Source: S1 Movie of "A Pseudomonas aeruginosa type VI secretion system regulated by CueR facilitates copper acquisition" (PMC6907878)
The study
The authors examine the H2 type VI secretion system (H2-T6SS), a protein export machine of this rod-shaped bacterium, and its relation to copper, using secretion assays, gene deletions, competition assays and live imaging.

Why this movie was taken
To look at ClpV2, an essential component of the H2-T6SS, in living cells. ClpV2 fused to sfGFP (green) is expressed from the chromosome; the grey image appears to be phase contrast (100x Ph3 objective). Caption conditions are LB medium with 0.25 mM EDTA (a metal chelator), or with 0.25 mM EDTA plus 0.1 mM CuSO4; a ΔretS strain (lacking the sensor RetS) is a control. Cells were grown to OD600 1.0 and spotted on an agarose pad. The first frame is labelled PAO1(Control) (PAO1 is wild type), the last ΔretS; conditions seem to follow one another, with the order between them not known. Each was imaged for 10 min, one image per 20 s, played at 10 frames per second. No scale bar or clock is seen in the two frames checked.

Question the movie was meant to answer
Where is ClpV2-sfGFP in the cells, does its distribution change over time, and does it differ between strains and media?

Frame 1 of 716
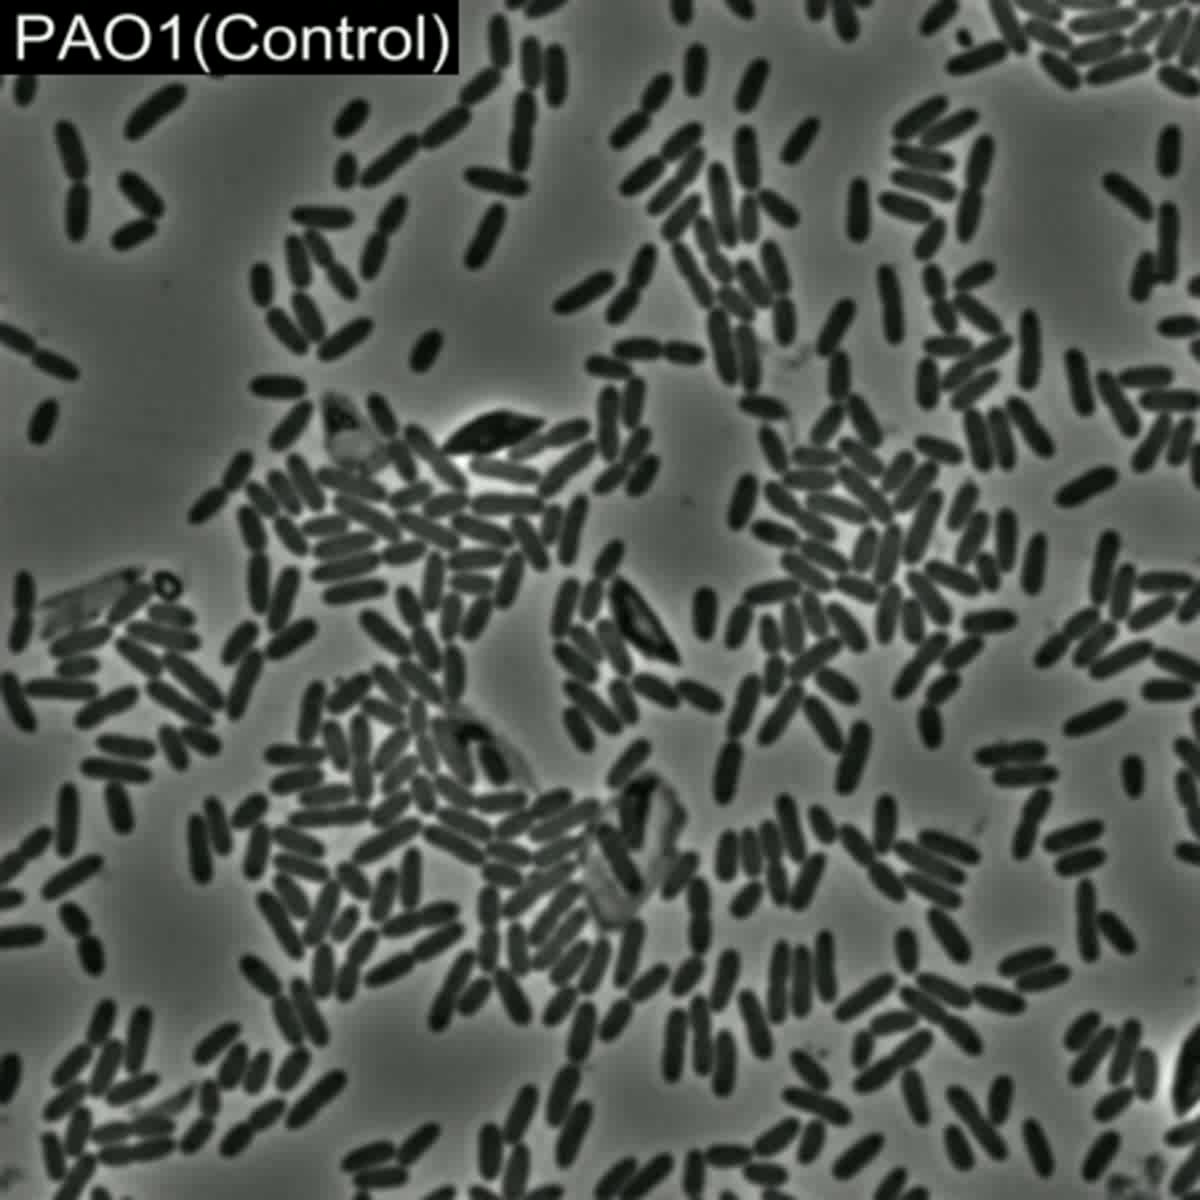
These Pseudomonas aeruginosa cells carry the genes for the H2-T6SS, a contractile, phage-tail-like machine. In type VI systems generally, a sheath assembles around an inner tube on a membrane-anchored baseplate, then contracts and drives the tube and its effectors out of the cell. A ClpV ATPase then pulls the spent sheath apart so that its subunits can be reused. Bright ClpV2-sfGFP foci would therefore probably mark contracted H2 sheaths being recycled, while diffuse signal would suggest a free cytoplasmic pool. The experiment asks whether metal chelation by EDTA, or copper added back, changes this activity. RetS is known to restrain T6SS expression through the Gac/Rsm pathway, so its deletion should show the machine derepressed.

In this PAO1 control, the cells form a mostly single-layered population of intact, phase-dark rods, and several are joined end to end or pinched at the middle, consistent with recent or ongoing division. No cell shows a distinct ClpV2-sfGFP focus, either at a pole or along its side, and any diffuse signal is too weak to separate from the phase image. H2 sheath recycling is thus undetected here. Low expression, rare firing or a strain without the fusion could each explain that, since the label does not say whether this control carries it.

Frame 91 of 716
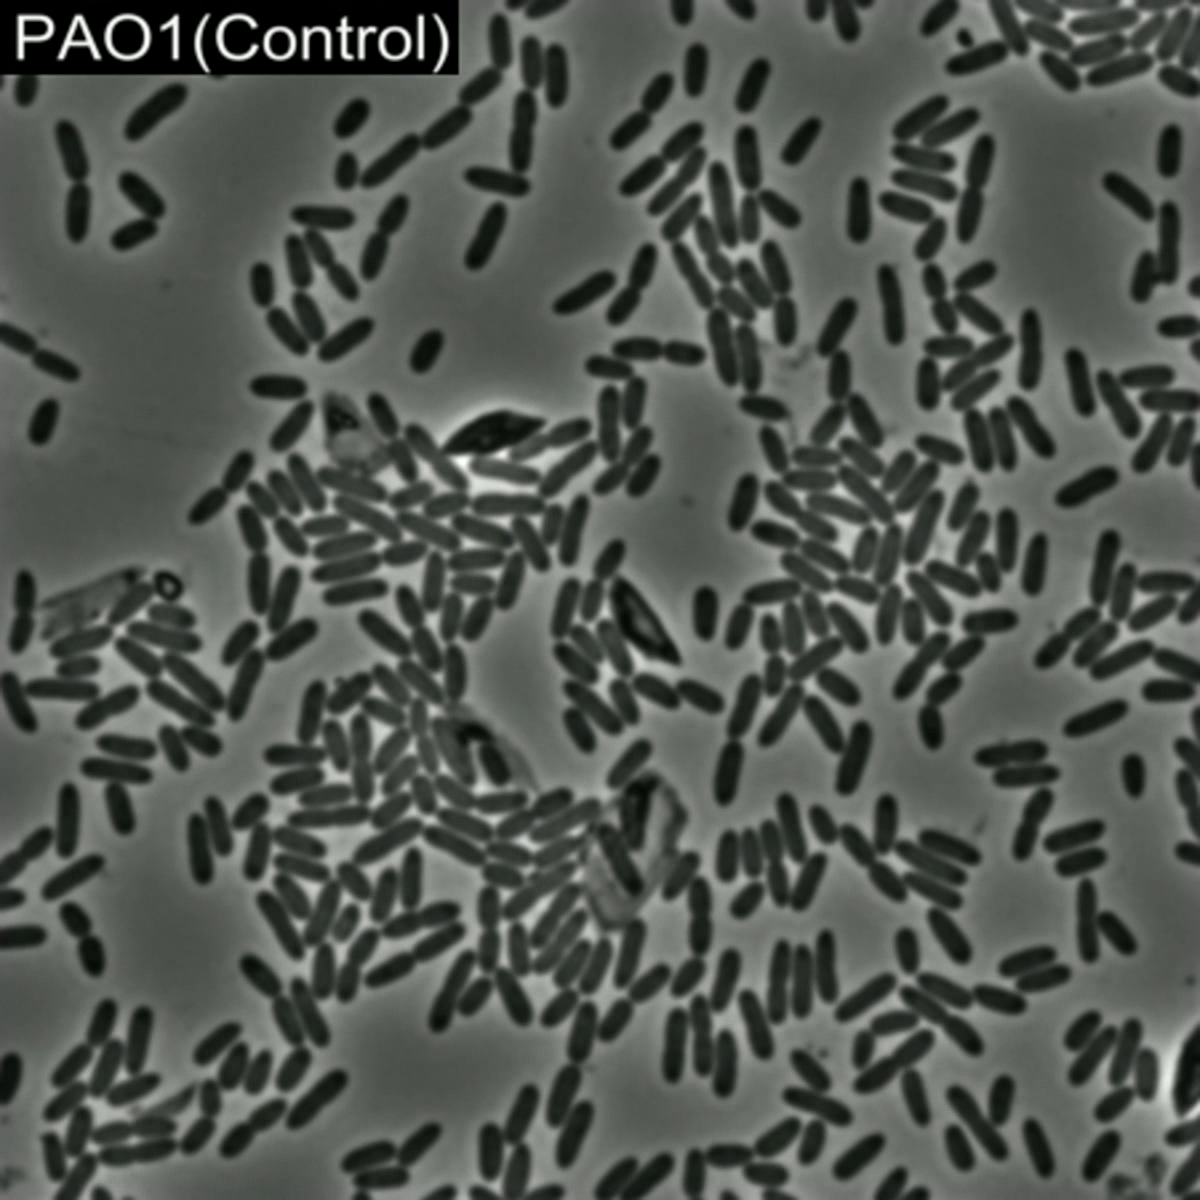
The PAO1 population stays essentially static over this interval, and no ClpV2-sfGFP focus appears in any cell. The joined and pinched rods keep the same shapes and neighbours, with no detectable elongation, completed separation, lysis or crawling. Each 20 s image is held for six movie frames, so about five minutes have passed. At a half-hour doubling time rods would already be roughly a tenth longer, so these cells are hardly growing, and the pad seems to hold them in place.

The absence of foci over repeated views makes it less likely that the first frame simply fell between firing events. In the H1 system of this species, one sheath takes about two and a half minutes to assemble, contract and be dismantled, and the dismantling is the slow part (PMC6657622). If H2 sheaths behave similarly, frequent firing across this many cells should have left some foci. Low H2-T6SS expression or very rare firing remains possible, as does a strain without the fusion, which would make this a background control.

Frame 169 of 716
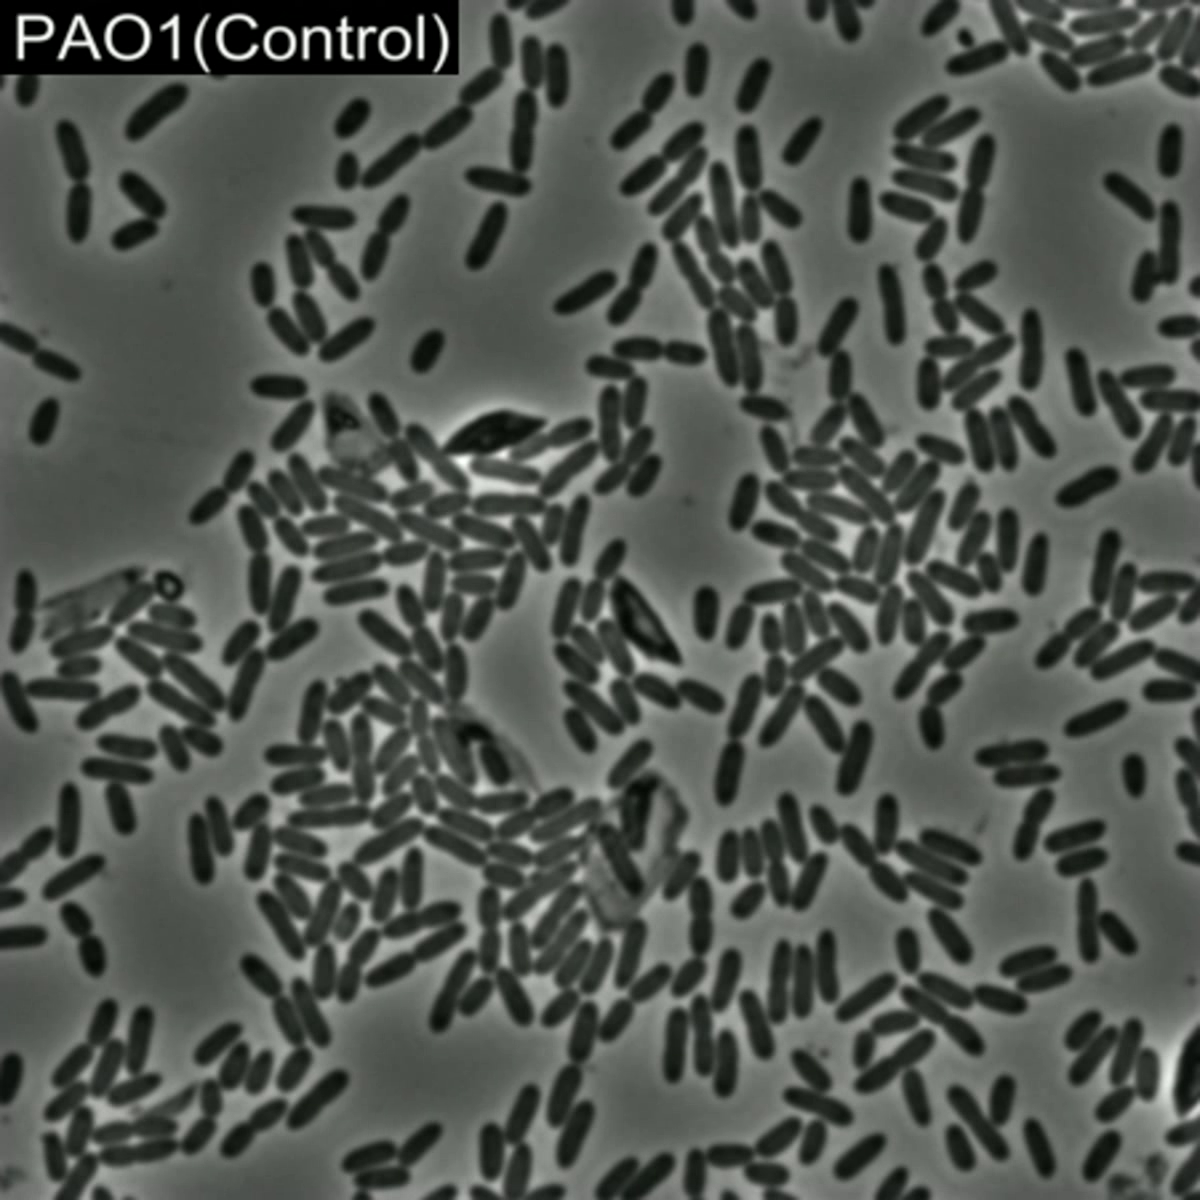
The PAO1 population again shows no detectable change: no ClpV2-sfGFP focus appears, even briefly, in the isolated rods or the crowded patches, and the pinched pairs remain joined. Close contact between sister cells is therefore not enough to provoke visible H2 sheath recycling here. That fits other work in which H2 sheaths assembled irrespective of cell-cell contact. There, kinship gave no truce: H2 firing by a sister cell provoked H1 retaliation from its neighbour (PMC11323562). The dark patches here thus point to low H2 expression or activity rather than to harmless neighbours.

In rich, aerated broth, *P. aeruginosa* typically doubles in roughly half an hour, so growth at that rate should lengthen rods by about a quarter in the nine minutes shown so far. These lengthen by less than 1%. Companion movies of the study used pads of agarose in half-strength phosphate-buffered saline, so lack of nutrients is the likely reason if the pad here was the same. Starvation might also dampen T6SS activity, so the missing foci need comparison with the other conditions before they can be attributed to repression, or to a strain lacking the fusion.

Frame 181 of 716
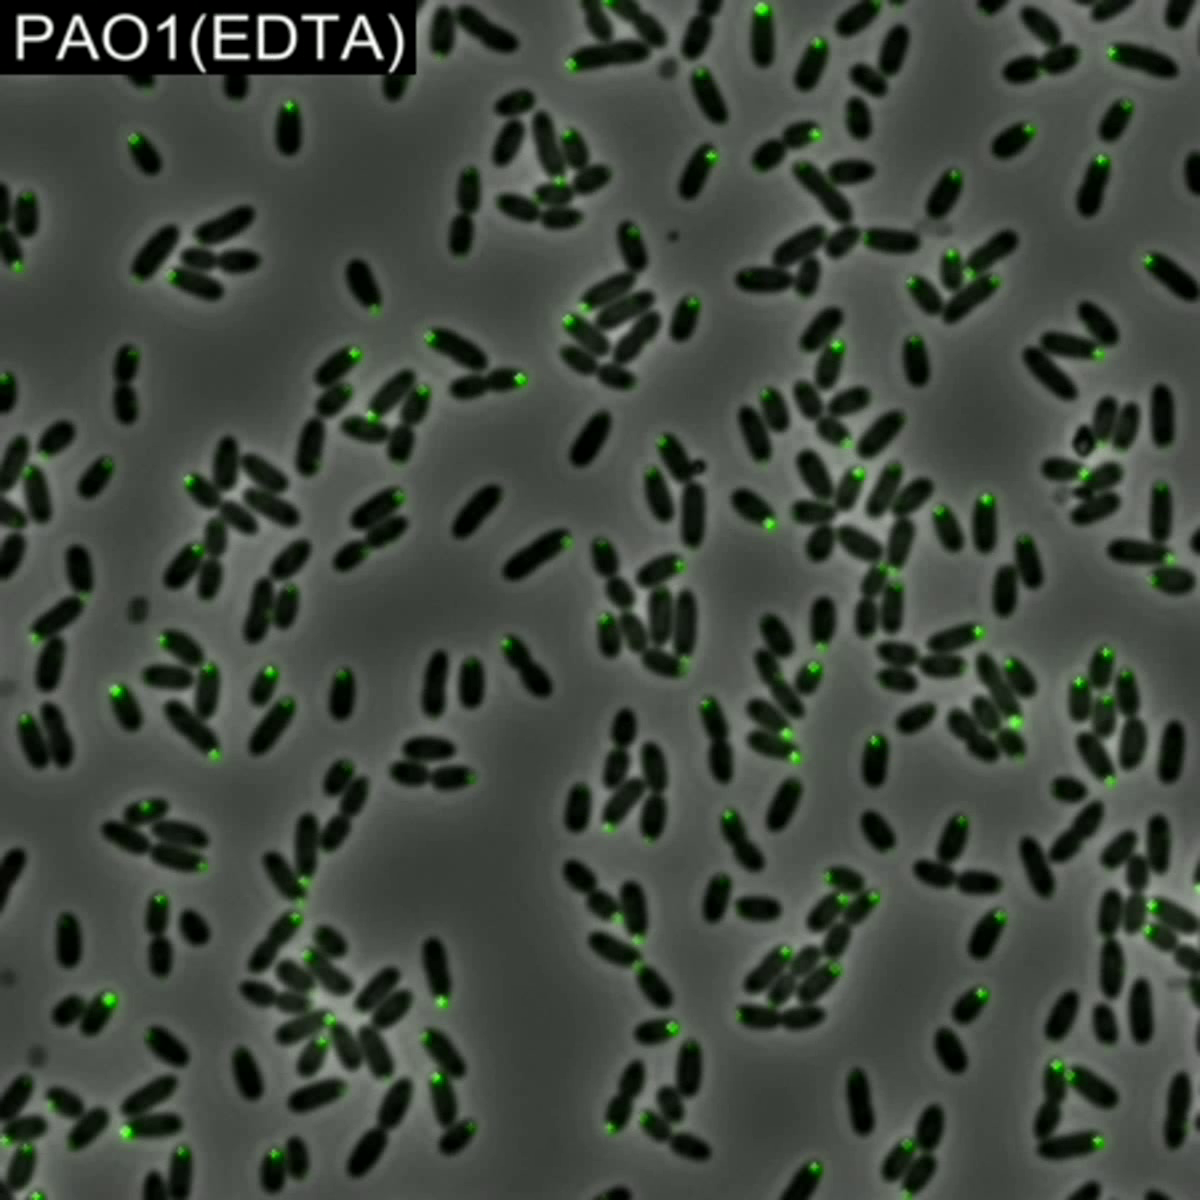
The movie has switched to a separate PAO1 population in EDTA, so this is a comparison with the control rather than a response by the same cells. ClpV2-sfGFP now gathers into compact foci in many rods, usually one per cell and almost always at one pole, while other rods show little or none. In several pinched pairs the focus lies at an outer end, the old pole, rather than at the division site.

EDTA-grown cells therefore make detectable ClpV2, and contracted H2 sheaths may be recruiting it at the pole. Chelation could act by depriving cells of copper or another metal, or by stripping the divalent cations that stabilise the outer membrane, which in other work triggers the H1 machine. One still view cannot exclude inactive protein accumulating at old poles; foci that come and go would favour firing. The control's darkness counts as repression only if that strain carries the fusion and was displayed alike.

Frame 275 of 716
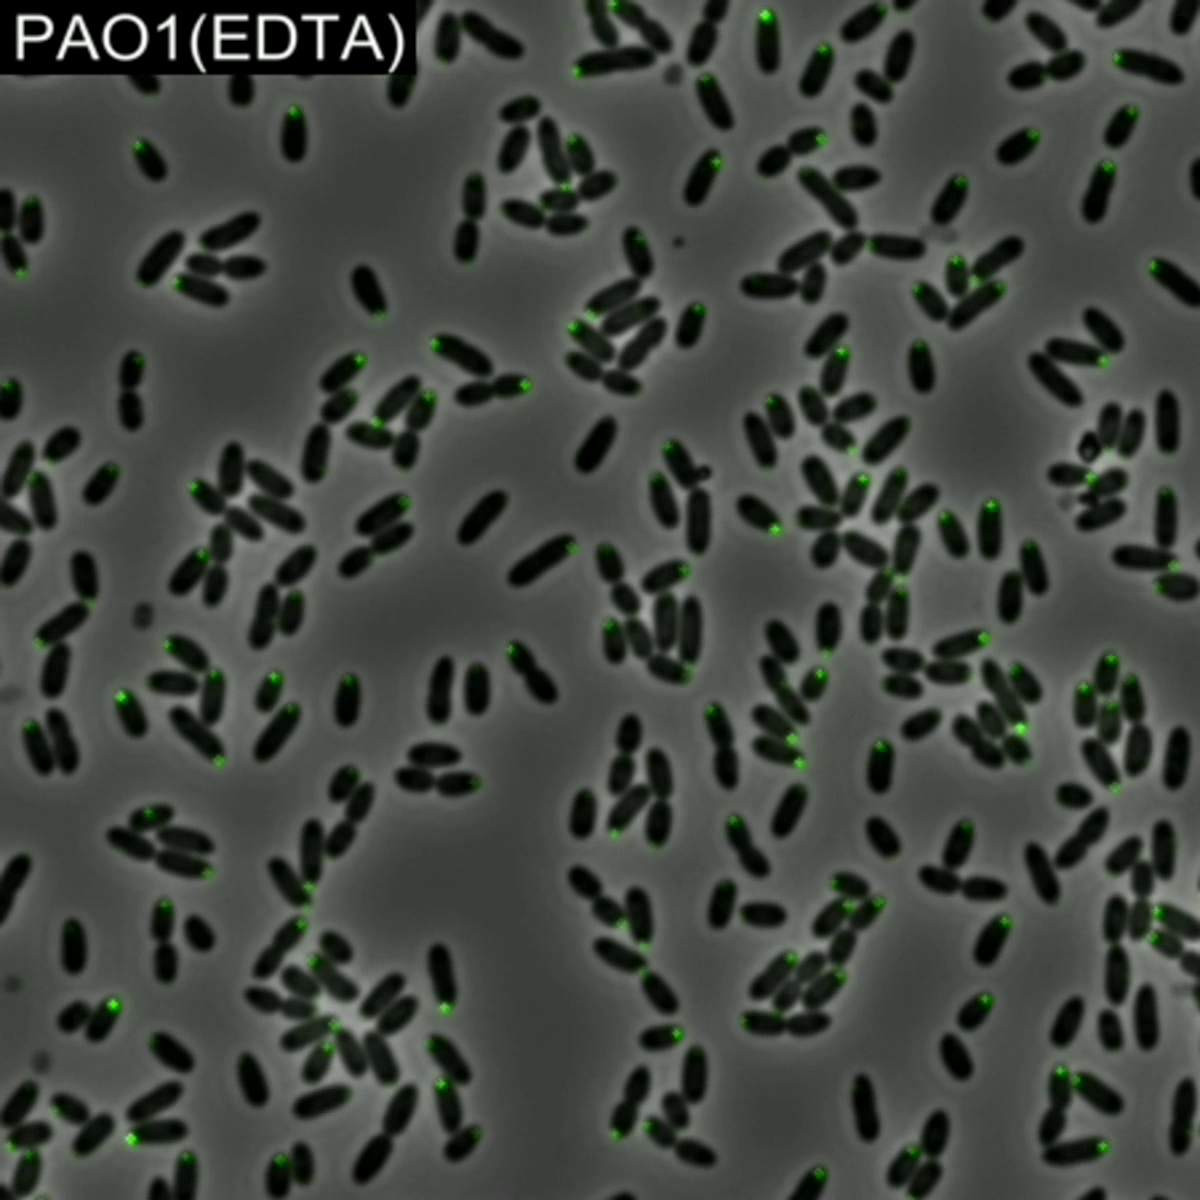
The EDTA-grown cells keep their ClpV2-sfGFP at the same poles throughout this interval. The foci I can follow neither jump to the other pole, split nor vanish, and no clear new ones appear in the rods that lacked them. If this condition fills about as many frames as the control did, roughly five minutes have passed, which is long compared with the assembly, contraction and disassembly cycles seen in actively firing type VI systems elsewhere.

This persistence weakens my earlier suggestion that the foci mark contracted sheaths being recycled. A long-lived polar pool now fits better, perhaps ClpV2 held at a stable H2 assembly or inactive protein retained at the old pole. Repeated firing at one fixed site, or exchange of ClpV2 molecules within a focus, could still go unseen.

The foci fade gradually and together while their ranking stays similar, which suggests photobleaching with little replacement by new fluorescent protein rather than coordinated disassembly. The rods show no clear elongation or separation.

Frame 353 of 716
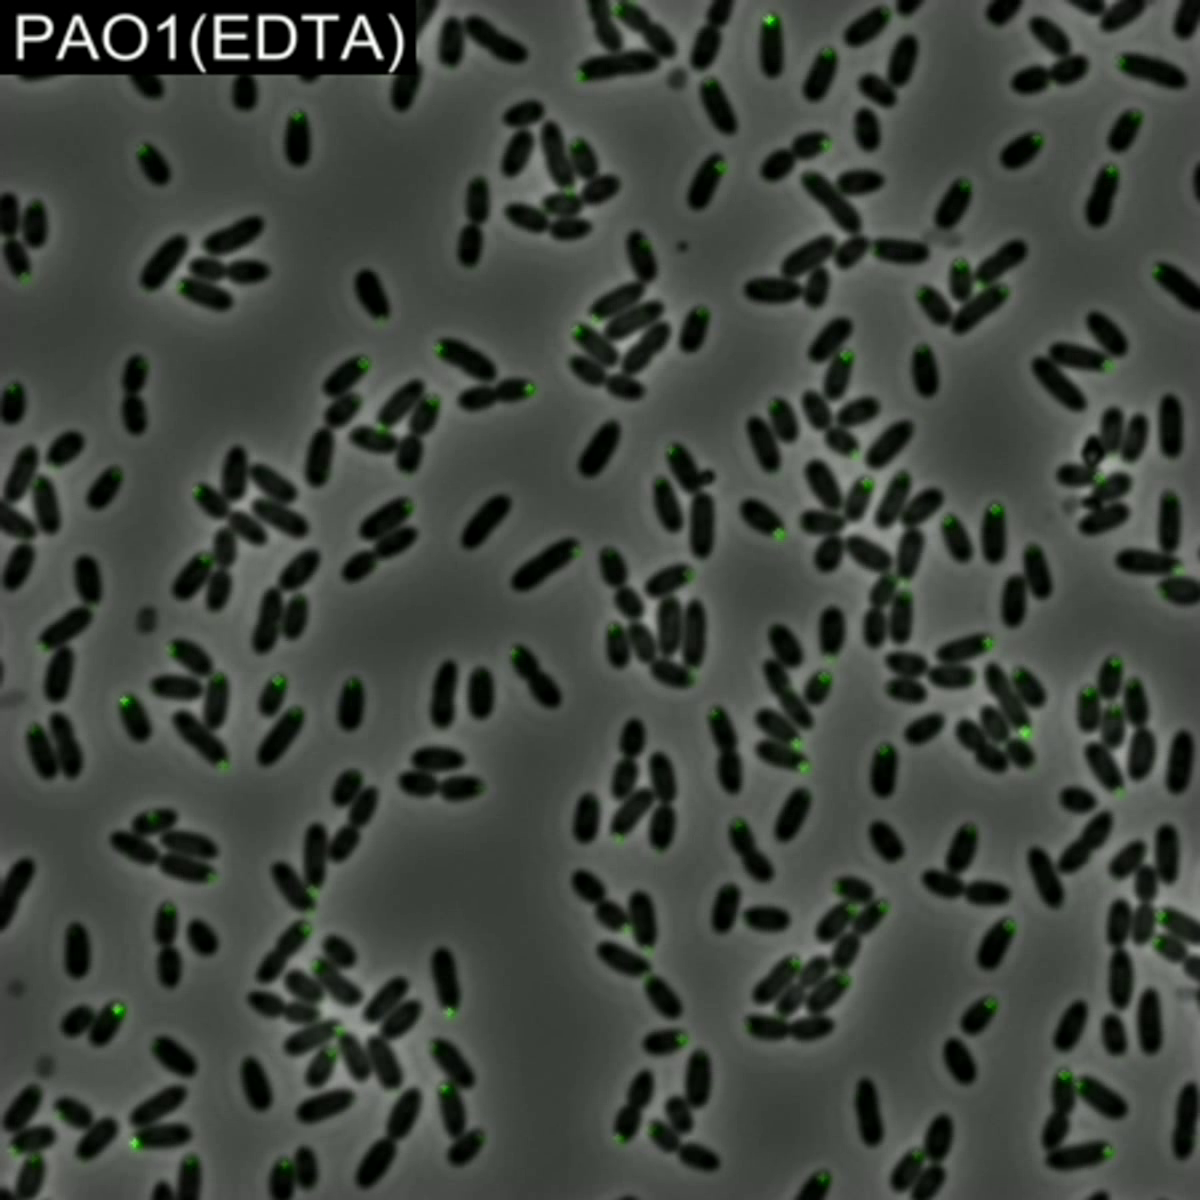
The EDTA-grown cells hold ClpV2 at the same poles to near the end of this condition, almost ten minutes in. I see no focus appear, disappear abruptly or change pole. They have all dimmed together to about half their starting brightness, which again suggests bleaching. In the H1 system of this species a whole sheath cycle lasts about two and a half minutes (PMC6657622), so persistence this long strengthens the case for a stable polar pool over single firing events, although firing and recovery between images could be missed. Such a pool need not be a machine at all: in *Burkholderia thailandensis*, ClpV-5 still gathers at the poles when the whole T6SS-5 gene cluster is deleted (PMC6394029).

Most pinched pairs still carry a focus at one outer end, while the partner stays dark. A retained old-pole deposit could produce this, because division would hand it to only one daughter, but unequal expression is also possible. The rods lengthen by only about 2% and none separates, so growth on this pad is very slow, and inheritance cannot be tested here.

